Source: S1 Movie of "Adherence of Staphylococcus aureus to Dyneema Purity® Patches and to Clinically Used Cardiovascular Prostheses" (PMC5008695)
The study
The authors put S. aureus on patches of Dyneema Purity (ultra-high-molecular-weight polyethylene) and on polyester and ePTFE patches used clinically, and compare bacterial adherence by colony counts, outgrowth time and microscopy under flow.

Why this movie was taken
It is one of three flow-cell films, each of a different material. This one is the yarn-composed Dyneema Purity fibers patch, a woven fabric. A 3 × 10 mm strip is glued at both ends to the bottom of a flow-cell channel at 37°C; LB medium with chloramphenicol flows at 250 µL/min. GFP-labelled S. aureus MW2 (a methicillin-resistant strain) is inoculated in the upstream bubble trap, which keeps supplying cells. Single view from the middle of the strip, 10× objective: bright field (grey, the fabric) overlaid with GFP (green, the bacteria). One frame about every 7 min; the printed clock runs from 00:00:00 to 05:50:00 (h:min:s). Scale bar 250 µm.

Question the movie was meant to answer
Do bacteria adhere to this patch under flow, and if so where, when, and how does the signal change over time?

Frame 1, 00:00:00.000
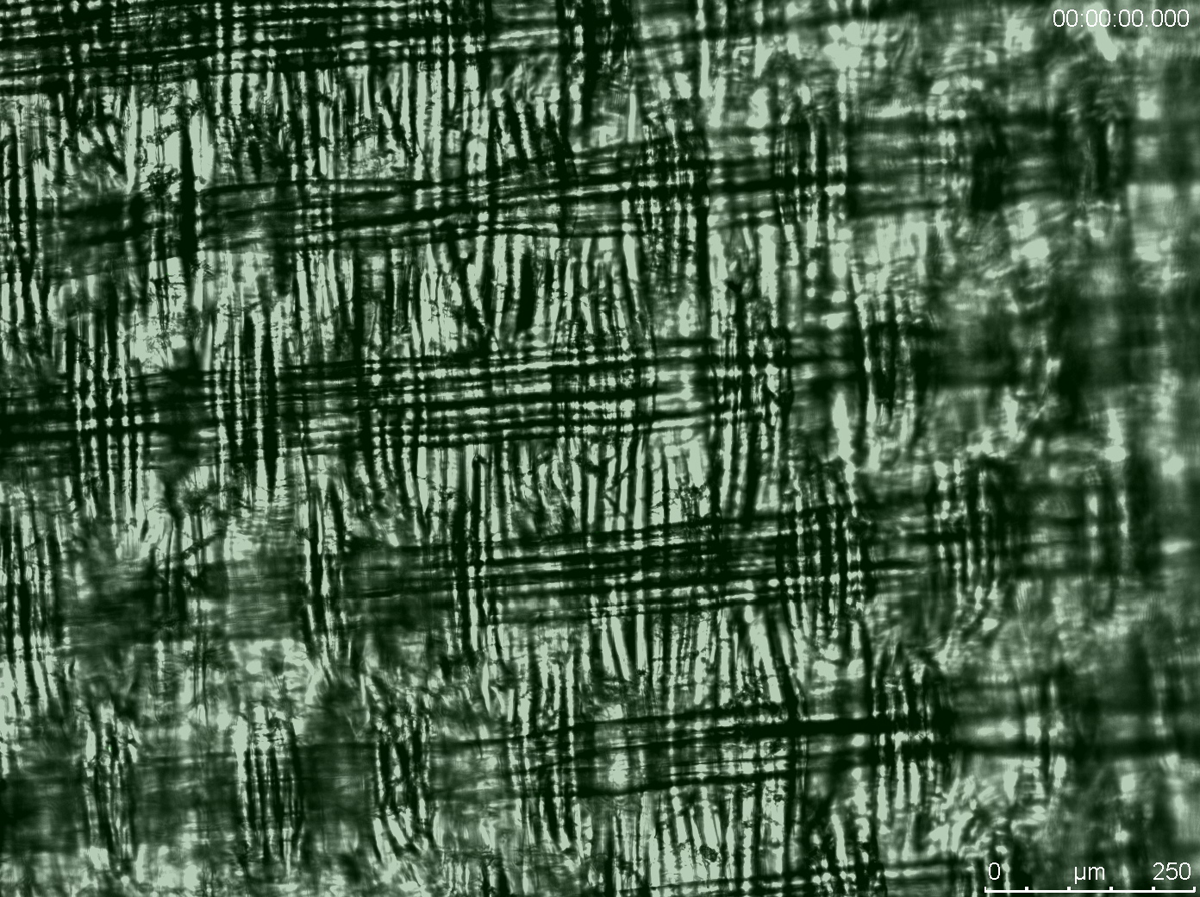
The system is a surface being seeded by *Staphylococcus aureus* MW2: warm LB carries cocci from the upstream bubble trap over a woven polyethylene patch. These cells cannot swim, so flow, settling and diffusion must bring them to the fibers. In other work, covalently anchored wall proteins and wall teichoic acids both help staphylococci hold on to hydrophobic surfaces, the proteins strongly (PMC8584566). Many of their adhesins bind host proteins such as fibrinogen, and no blood coating is mentioned here, so attachment probably relies on the less specific contacts. Attached cells can divide and build a matrix-bound biofilm, while shear strips off the weakly held ones. Chloramphenicol presumably maintains the GFP plasmid, so GFP reports bacterial mass, whether newly arrived or grown in place.

The weave offers sheltered niches, since crossing yarns of fine filaments leave grooves and gaps where flow should slow. The experiment asks whether bacteria exploit them.

At time zero no colonization is detectable: GFP forms an even background with only three pinpoint specks, which a single frame cannot tell from cells passing in the flow. Single cocci, about 1 µm wide, could be missed at 10×, particularly where the fabric is out of focus. Small dark grains lie among some fibers, but without distinct GFP signal they cannot be called bacteria.

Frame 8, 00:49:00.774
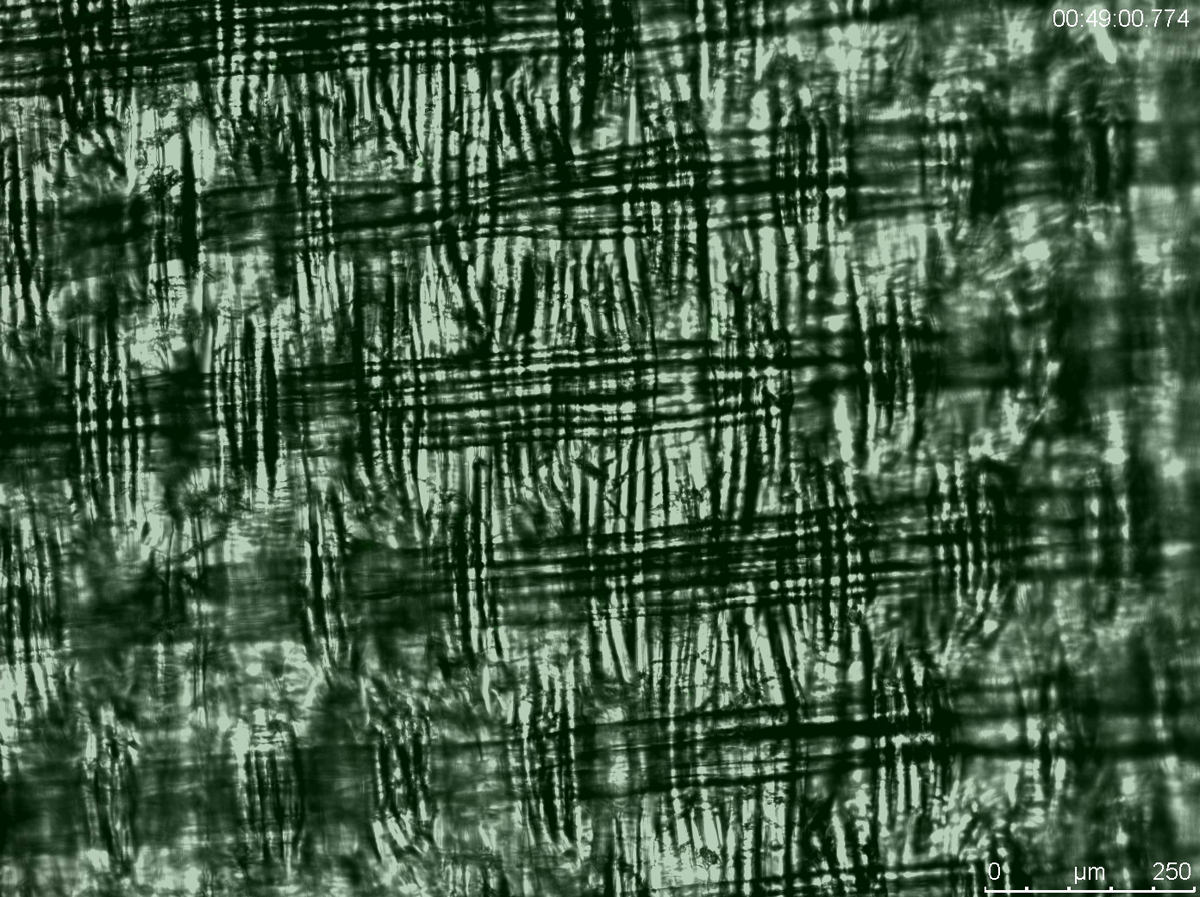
*S. aureus* has begun to land and a few cells have held on, although the population is still sparse enough to be hard to see against the fabric. Faint pinpoint GFP foci appear from about 0:21. By 0:49 some twenty are detectable, and about nine of them have stayed at the same spot through at least two frames, the earliest since 0:21 to 0:28. They are scattered over several yarns; on the central yarn one sits at a filament crossing from 0:42, and a broader faint patch has just appeared at its upper edge.

Most early arrivals do not stay: of the two dozen specks that first show between 0:21 and 0:35, about two thirds are seen once and are gone 7 minutes later. Those are probably cells passing in the flow or loosely held, so seeding looks like frequent contact with only occasional retention. The dark grains among the fibers stay in place without gaining signal, so they look more like debris or part of the fabric than growing colonies.

*S. aureus* in rich medium at 37°C typically doubles in about half an hour, perhaps more slowly here with chloramphenicol and a plasmid. A coccus attached early would have only a few descendants by now, so these foci are probably single cells, small clumps or their first daughters. Rapid, dense coating of the visible fibers is ruled out.

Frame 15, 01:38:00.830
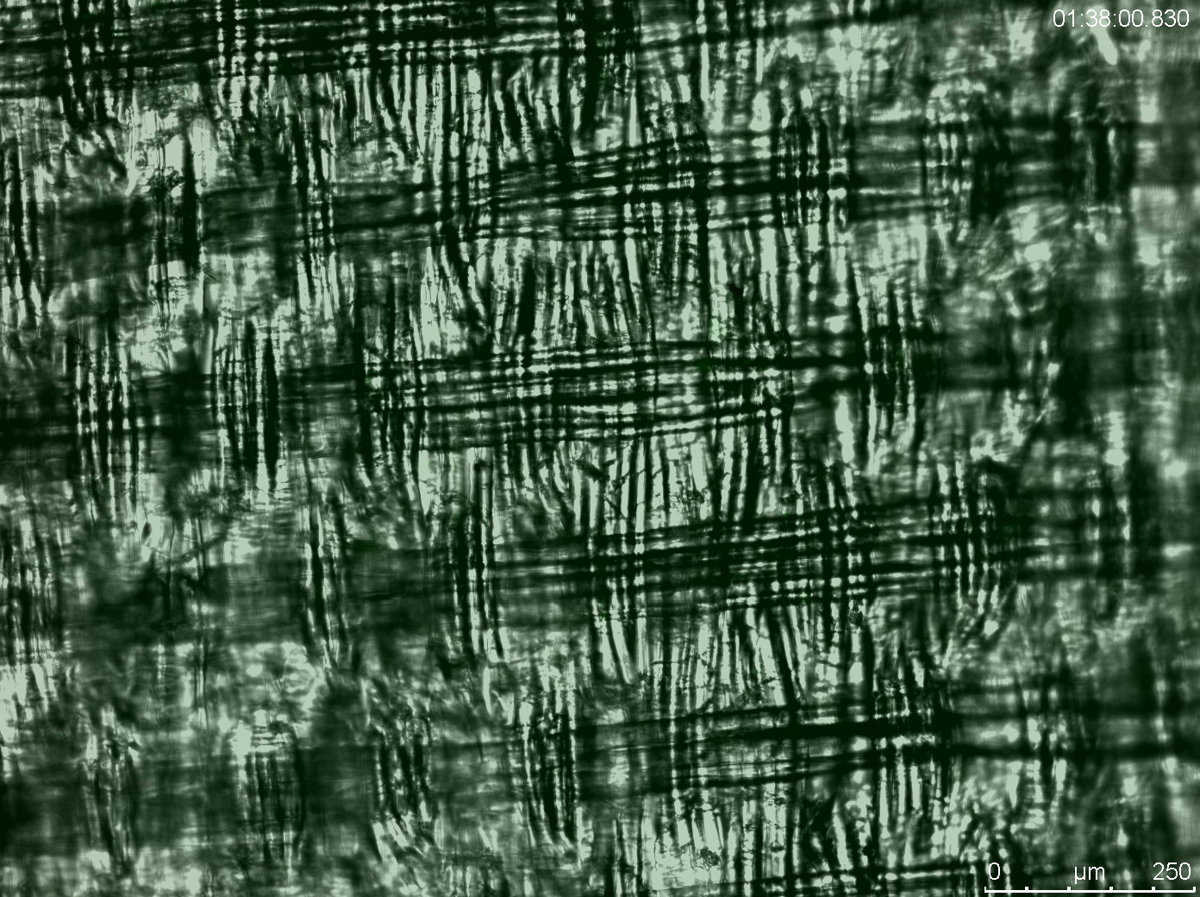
The bacterial population on the weave is building up through landing, growth and loss together. Detectable GFP foci have risen from about twenty to about sixty since 0:49, spread over several yarns. The patch at the upper edge of the central yarn, where it crosses fine perpendicular filaments, has held its place since 0:49 and become slightly brighter. Farther along that yarn a faint focus in one groove has lengthened to about 50 µm. Both are now just visible by eye.

Retention is still uncertain for young clusters. A compact one at a crossing on the central yarn gained about fourfold in signal from 0:49 to 1:17, moved roughly 10 µm by 1:24, and had lost about three quarters of its signal by 1:31. Two others on neighbouring fibers fell just as sharply within 7 to 14 minutes. The fabric and focus are steady then, so cells most likely detached under shear. Many other specks also last only one frame.

The surviving foci probably mark small clusters in which cocci have divided a few times, while the bubble trap keeps adding cells; frames 7 minutes apart cannot separate the two. Their position fits slower flow and more contact surface at crossings and grooves, but the best-focused yarns are also where small clusters are easiest to detect.

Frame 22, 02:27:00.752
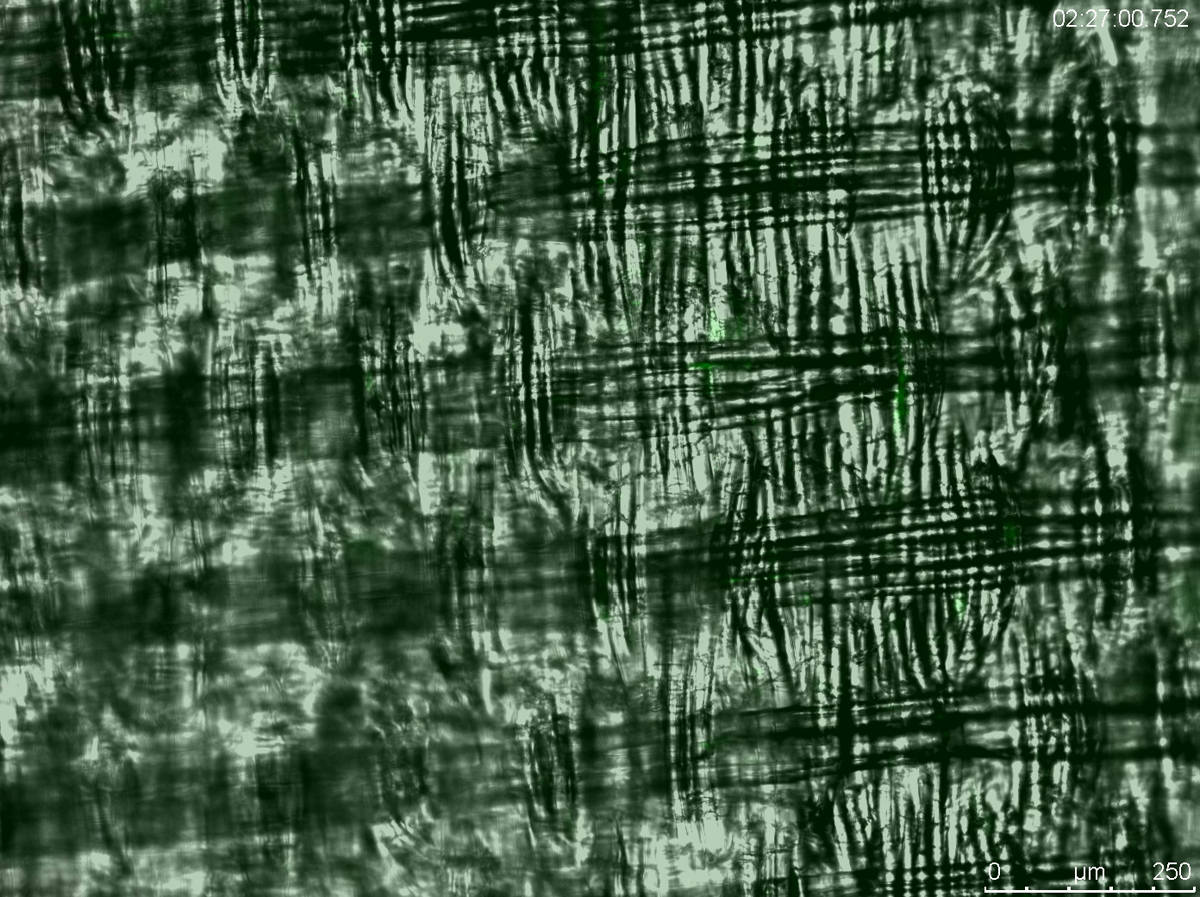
*S. aureus* has now established itself on the fibers, and the earlier foci hold up as real colonization. The clusters at the upper edge of the central yarn stayed with the same filaments and their signal has roughly tripled or quadrupled since 1:38. Farther along that yarn, bacteria form a streak roughly 100 µm long beside a crossing filament, and small foci mark the next yarn. The focal plane or fabric shifted between 1:59 and 2:06, but the streak had already stretched along its groove by 1:59, so it was not merely brought into focus. From 2:06 on the view is steady, and GFP keeps rising at the same sites, which argues for real gain in bacterial mass.

That gradual, local rise fits division of attached cocci, whose daughters tend to stay clumped, though continued capture from the inoculated flow could add to it. The streak lengthened from about 50 to 130 µm of faint signal in the 21 minutes before the shift, more than pushing from one spot should achieve, so several cells along the groove probably grew into view together. Grooves between filaments may shelter cells from shear and guide where clusters spread. Most of the visible weave remains without distinct signal, so colonization is patchy. Whether matrix is forming cannot be told from GFP.

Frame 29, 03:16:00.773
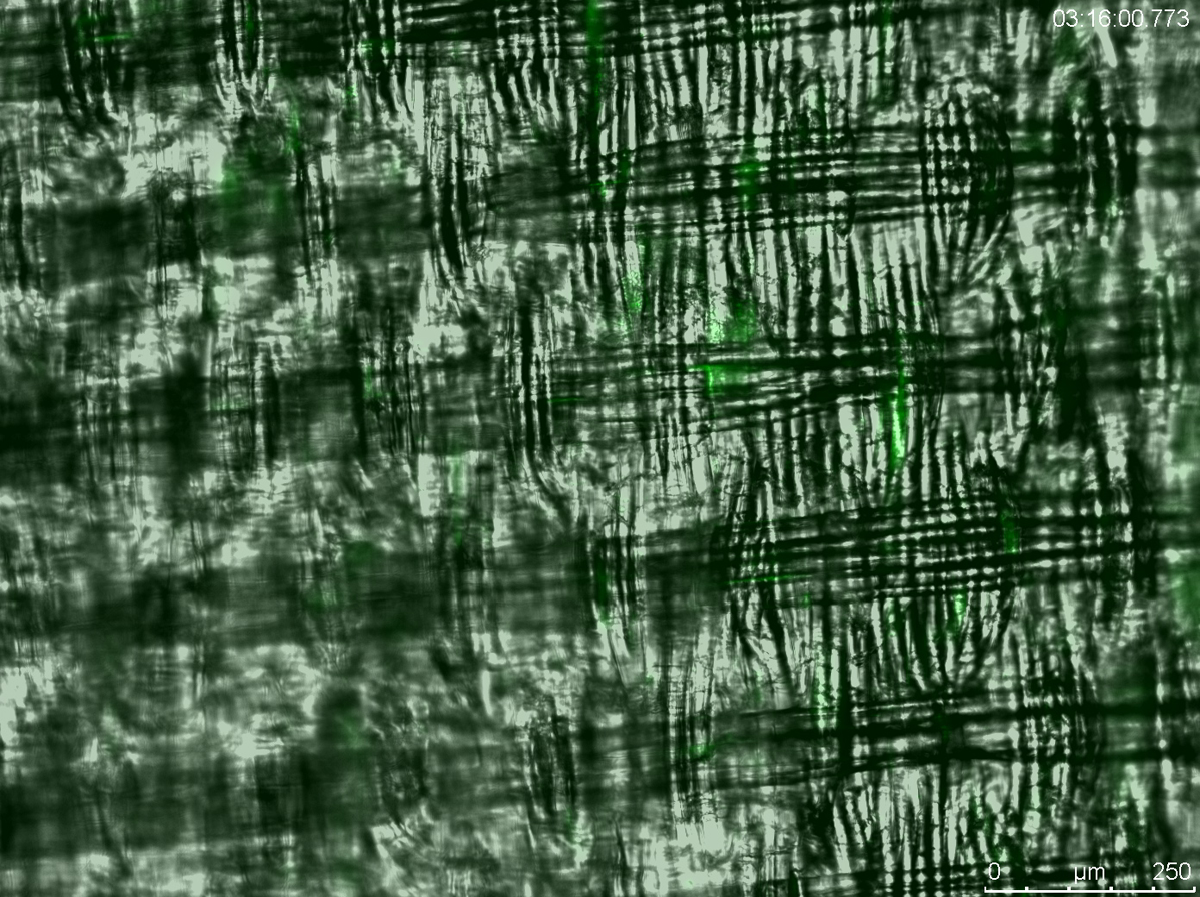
*S. aureus* is now in a growth phase across the weave: established clusters enlarge in place while many faint ones become plain. The streak beside the crossing filament on the central yarn brightens steadily and stays narrow, as if the groove confines the daughters. The pair of clusters at that yarn's upper edge instead widens over several neighbouring filaments, mostly after about 2:48. The fabric and focus hold steady, so these are real gains in bacterial mass.

Foci on the yarns above and below, barely detectable at 2:27, are now distinct, some as elongated streaks along filaments. Their later rise fits later arrival, fewer founders or slower early growth. Hazy GFP patches in blurred parts of the fabric strengthen too, suggesting bacteria at other depths of the weave. The central yarn was therefore not a uniquely favoured site, only one of the easiest to see.

Signal in the established clusters rises about three- to fourfold in 49 minutes, a doubling every 25 to 35 minutes if GFP tracks cell mass, which division of attached cells can account for. A focus on the yarn above gains about eightfold, faster than that, so continued capture probably adds to some sites. No large cluster visibly detaches.

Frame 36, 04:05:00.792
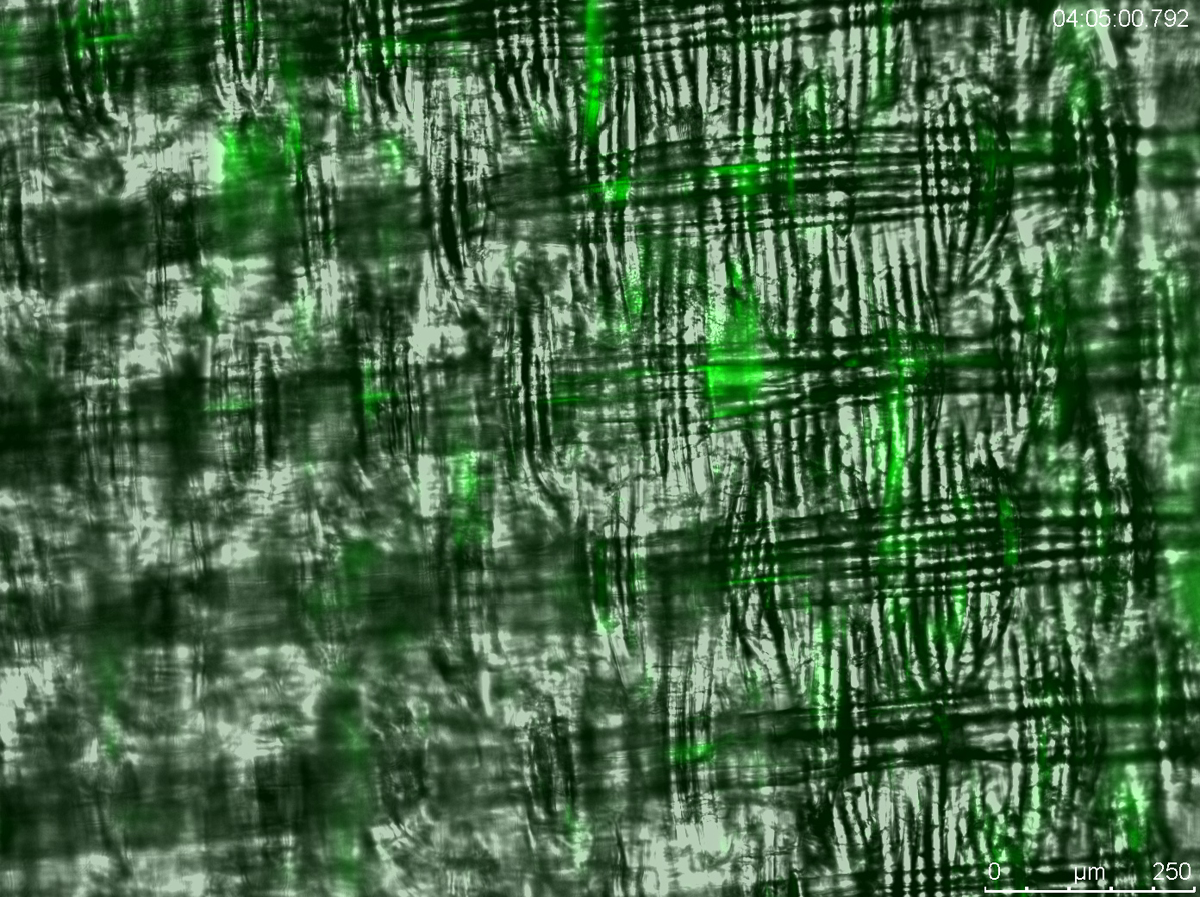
*S. aureus* is still in vigorous growth, and its clusters are now spreading along the spaces the weave provides. On the central yarn, the paired clusters have brightened and nearly joined across the yarn, keeping straight margins that follow filaments, as if fibers wall in the growing mass. The neighbouring streak has roughly doubled in length, mostly from one end, and now reaches toward the next yarn. A little over one doubling would suffice if daughters are pushed along a groove, but growth alone need not favour one end; shear may also carry loosened cells along it and reattach them nearby.

On the yarn above, a focus at a crossing extends along both fiber directions. Hazy patches elsewhere strengthen too, so many sites gain bacterial mass in parallel, with no plateau yet. This steady rise at existing sites favours division as the main source, with capture still contributing. Large areas remain without distinct signal, and no cluster is visibly lost, so retention appears good at this flow. Whether matrix provides it remains unknown.

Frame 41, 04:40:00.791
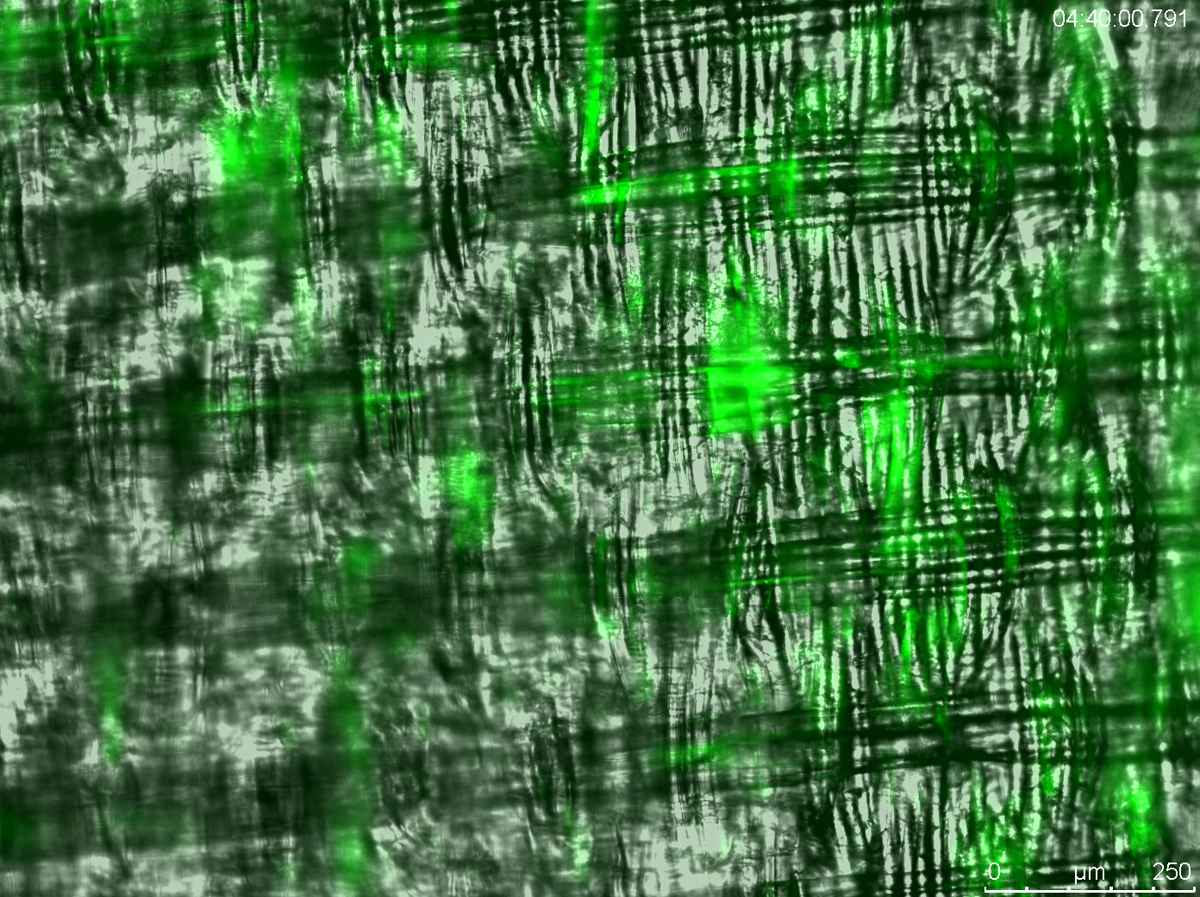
*S. aureus* is still growing without a visible plateau, and separate colonies are now merging into larger populations. On the yarn above the central one, foci join into a continuous band about 250 µm long in one groove along the filaments. The gap fills gradually, mostly after about 4:19. This is much farther than one or so doublings would push non-motile cocci from either end, so sparse cells already in the groove probably grew into view, perhaps helped by shear carrying cells along it.

The paired clusters on the central yarn have fused into one dense mass. Its straight edge on one side stays put while the opposite side extends along the filaments, again suggesting confinement by fibers. The neighbouring streak, earlier confined, now occupies adjacent grooves. Its brightest parts may be near display saturation, hiding further gain there.

Hazy patches strengthen across the weave, so bacteria probably also multiply at other depths. No cluster visibly detaches; much fabric still lacks distinct signal.

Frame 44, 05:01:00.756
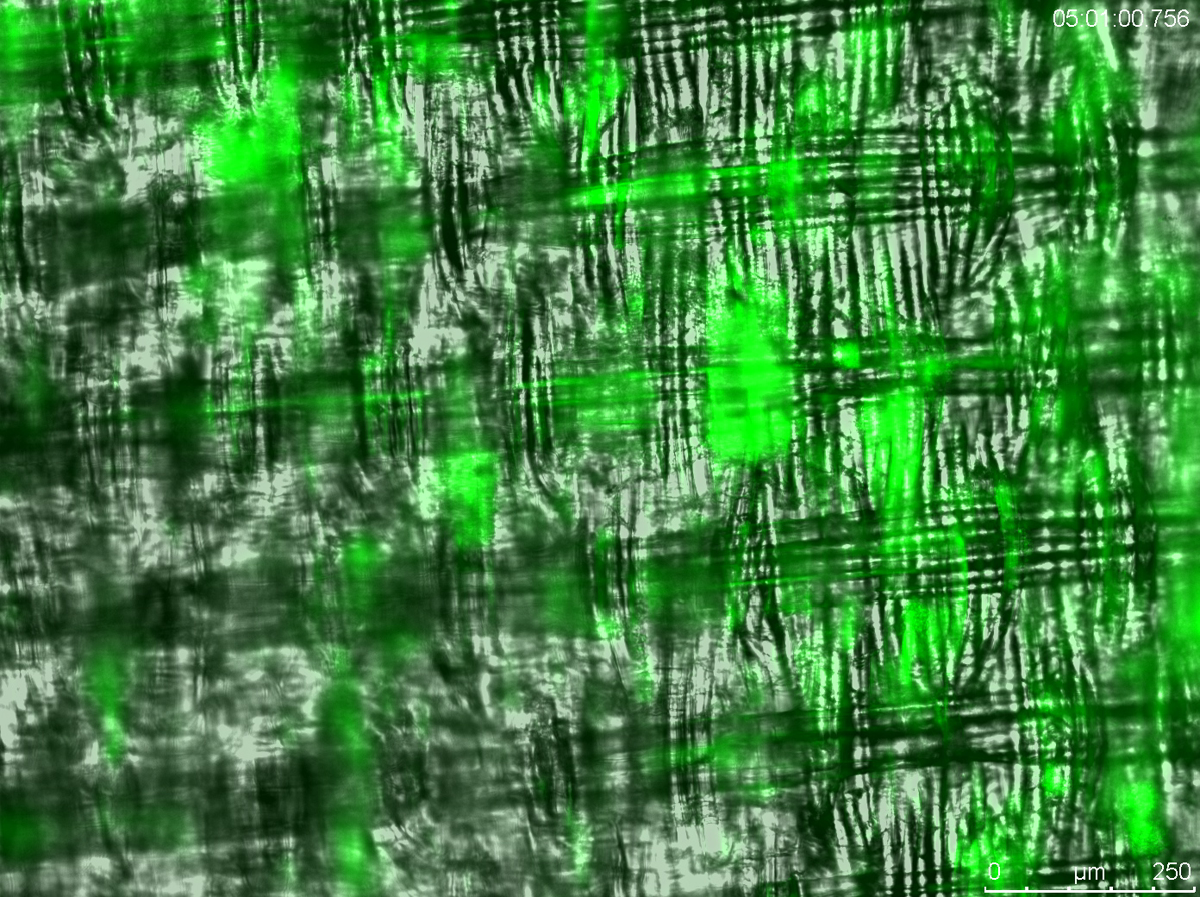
*S. aureus* is still multiplying at established sites, with no plateau, although GFP across the weave now doubles in about 30 minutes rather than the 25 of the previous hour. The dense mass on the central yarn has thickened, and its front facing the next yarn moves about 40 µm farther along the filaments, gradually over 21 minutes. Its lateral margins move 10 µm or less. Growth alone could account for this if pushing daughters add up across the mass, with the fibers resisting sideways spread and leaving the grooves open. That front was sharp at 4:40 and is now ragged, so whatever held it was at most a temporary barrier. Shear carrying loosened cells a short way could also contribute.

A small neighbouring focus on the same yarn brightens but stays compact, probably a tightly enclosed cluster. The groove streaks and hazier patches also gain signal in place, so bacterial mass is rising at several depths. Near-saturated GFP hides how much the densest clusters still gain. No large cluster visibly detaches, showing good retention at this flow, but whether matrix or the sheltering weave provides it remains open.

